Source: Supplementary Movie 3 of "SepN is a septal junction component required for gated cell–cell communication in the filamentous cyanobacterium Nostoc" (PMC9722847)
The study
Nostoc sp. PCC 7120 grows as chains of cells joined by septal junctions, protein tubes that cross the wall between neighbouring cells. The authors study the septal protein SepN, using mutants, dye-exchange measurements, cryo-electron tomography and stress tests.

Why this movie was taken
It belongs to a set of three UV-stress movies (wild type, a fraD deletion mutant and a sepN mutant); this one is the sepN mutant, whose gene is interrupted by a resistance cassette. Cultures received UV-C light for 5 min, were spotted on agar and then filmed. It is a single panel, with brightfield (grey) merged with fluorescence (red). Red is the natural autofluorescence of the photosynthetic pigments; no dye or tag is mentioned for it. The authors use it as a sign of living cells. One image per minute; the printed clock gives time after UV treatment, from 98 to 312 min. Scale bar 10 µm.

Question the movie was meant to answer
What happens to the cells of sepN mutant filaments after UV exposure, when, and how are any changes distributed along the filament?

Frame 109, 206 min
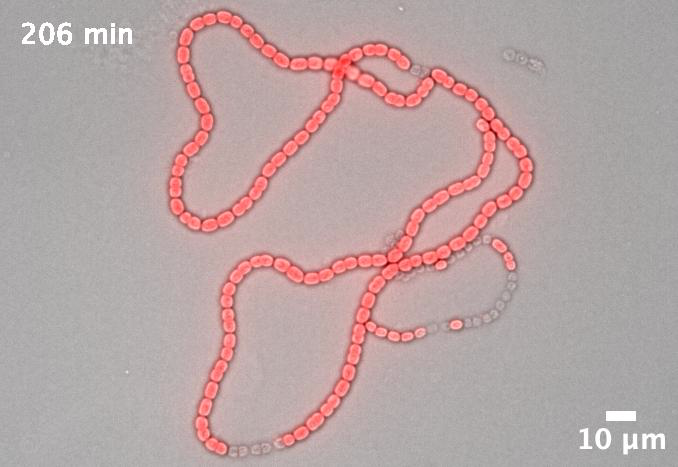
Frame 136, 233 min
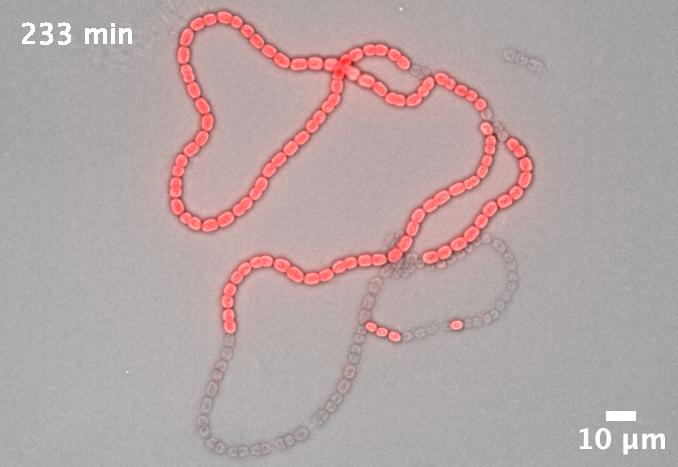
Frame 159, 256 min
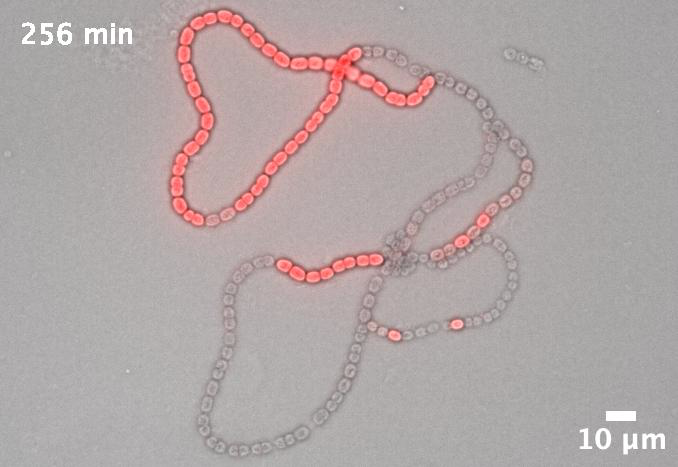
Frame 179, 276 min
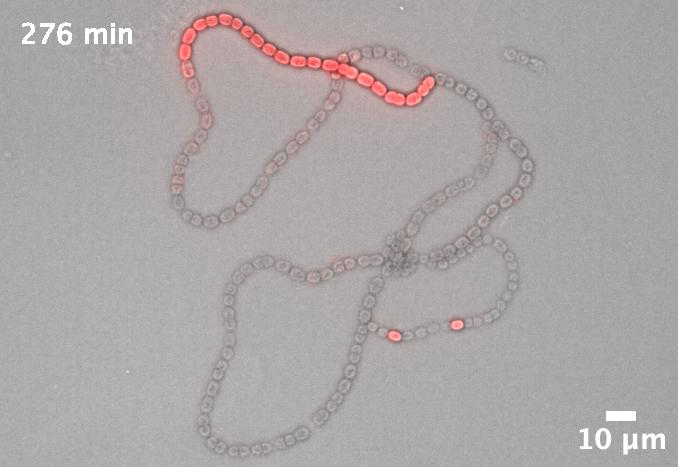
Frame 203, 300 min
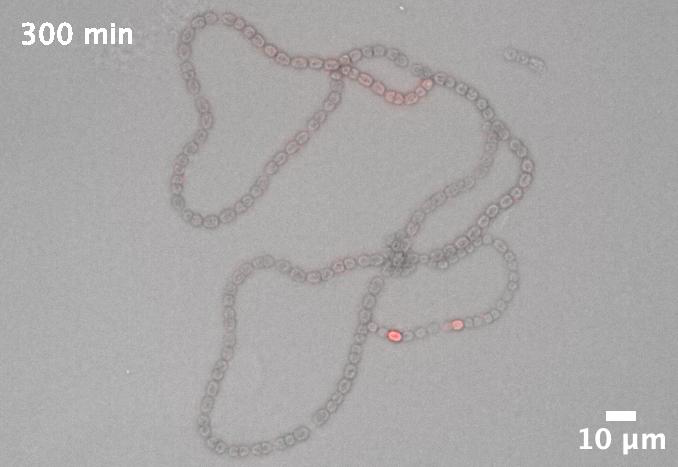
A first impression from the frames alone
A slow, filament-scale order of death may underlie the apparently separate foci. Seen: the thick chains look as if they could be one continuous filament with free ends beside the outer chain and beside the old upper gap. Traced that way, block losses fall roughly in contour order toward one end: lower-loop base from about 200 min, lower arms by 228, upper chain by about 238, upper arch by 248, straight arm of the large loop about 256-270, its other side to about 275, and the last run to 300. There are clear exceptions: the early two-cell gap, the late outer arm, the straight arm dying from its bend, and surviving cells at the upper crossing. Inference: a spreading stress signal or metabolite loss could sensitize cells ahead of visible lysis. A gradient in UV dose, drying or imaging light across the field would also give this order, because loss also runs broadly from one side of the field to the other.

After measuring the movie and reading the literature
Death crosses one bacterial filament in rough order
In one UV-damaged Nostoc filament lacking SepN, cells died in neighbouring blocks whose times rose roughly with distance along about 70% of the filament, but the order had clear breaks, did not repeat in the one other gating-mutant filament traced, and cannot be separated from a slow gradient across the field.

The decisive tests, more sepN filaments and a marker of early stress, cannot be run: there is one filament. The tests that could be run went partly against a filament-wide order.

When a Nostoc cell is fatally damaged, its neighbours are normally protected because the junctions between them close. The source paper shows that mutants lacking this gate lose several adjacent cells together after UV. The first reader asked whether, in this sepN movie, the blocks also follow a slow order along the filament.

As cells lose colour the two crossings untangle, and the thick chain reads as one filament with two free ends. Death time along it is a stepped profile: 202 min at the lower-loop base, rising to 298 min at the end of the last run. Over that 71% of the contour the order is strong (rho 0.92); over the rest it rises and then falls. There are 5 to 9 foci, depending on the threshold, and the chain's first death, a two-cell gap at 130 min, fits no order.

Locally, the filament matters. Contour neighbours die a median 1.5 min apart; strands side by side but distant along the contour differ by 14 min (318 and 58 pairs). A dead contour neighbour is the strongest predictor of death; a dead cell on another strand adds no risk. Yet 66 of 162 bin deaths had no dead neighbour a minute earlier, many being blocks falling at once. Fast coupling and shared sensitivity both fit that. This is the authors' collective lysis, timed; its mechanism is untested here.

The slower trend is ambiguous. Overall, distance along the filament fits better than field position (79% against 68% of variance, early gap left out), but field position wins in two of three sections and once local spread is included. That meets the reader's own condition for refutation. Random foci with local spread give this much order in about 1% of tightly matched simulations, but in up to 75% with faster fronts.

A signal through living cytoplasm is weakened by the early gap: cells beside it survived over 100 min, and the order continued across it. Early dimming is absent in the median but small in the last two runs. The ΔfraD filament lacks the order from its first focus; the long WT filament shows a partial one. A UV gradient is unlikely because irradiation preceded spotting; drying, imaging light and inherited differences remain.

So one filament shows a patchy, partly directional order built on known collective lysis. Neither the paper nor seven searches showed it, but one filament cannot establish a filament-wide signal.

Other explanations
1. Spreading stress signal or metabolite loss sensitising cells ahead of lysis (reader's idea), about 15%. Needs a reporter of early stress and more sepN filaments; neither exists here. For: contour beats field plane in plain regression; matched null rarely as ordered. Against: the early two-cell gap (n = 1) lysed at 130 min, yet neighbours lived another ~105-115 min and the order continues across it (236 to 246 min), so a signal through living cytoplasm after 130 min could not have crossed. A periplasmic or earlier signal is not excluded. Median red is 0.98-1.00 until 5 min before death, but the last two runs were at 0.90-0.93 about 9 min before, so a small early dip there is not ruled out. ΔfraD lacks the order.

2. Gradient across the field, about 20%. UV: unlikely, irradiation in a dish came before spotting. Drying or imaging light remain possible: field y does as well as contour distance after adjacency, and the plane fits better in two of three sections. Against as the sole cause: overlapping strands die 33-61 min apart, and the thin filament in the same area starts before 120 min yet keeps two cells past 290 (supplied stills; not measured).

3. Inherited differences in UV damage or repair, about 15% as main cause of the slow trend. Would give synchronous blocks and continuity across a dead gap, both seen. Against: WT correlation fades within a few cells, but WT is censored.

4. Artefact (drift, focus, bleaching): rejected for the order. Overlap with the thin filament affects times near 160-190 and 800-860 px, so the 846 px focus is doubtful.

5. Delayed phage-type lysis after UV: not testable here.

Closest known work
Nearest, opened: PMC9722847, the source. Same: contiguous lysis after UV in gating mutants. Left as new: minute-by-minute death time along one filament, and its rough order over about 70% of the contour.
PMC6463045 (opened, passages): review; ionophore or oxidative stress lowers communication; no death order in passages read.
PMC7845620 (opened, passages): communicating and non-communicating cells coexist in one filament, which could set block edges; no death data in passages read.
PMC13689106 (opened, passages): FLIP and FRAP in a ΔfraC-ΔfraD mutant with irregular exchange along filaments; no lysis in passages read.
PMC10689466 (search result only): coordinated mass lysis in a mat-forming cyanobacterium in dark anoxia.
The source's refs 29 and 30 on UV lysis of individual cells were not opened. Seven searches returned no filament-scale order of death; they match titles and abstracts of open papers only.

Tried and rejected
UV-dose gradient across the field: unlikely, irradiation came before spotting. Pre-lysis dimming: an apparent 5-15% dip mostly shrinks when the ridge is searched across the strand, so it was partly movement; 7-10% remains in the last two runs. Lysate acting on nearby strands: no positive effect. First WT measurement was spoiled by uncorrected drift (false loss at 139 min) and replaced by a check. True earliest death as origin: no order. First hazard-model run failed on a code error and was rerun. Not run: death times for the thin filament; within-sepN replication (no movie).

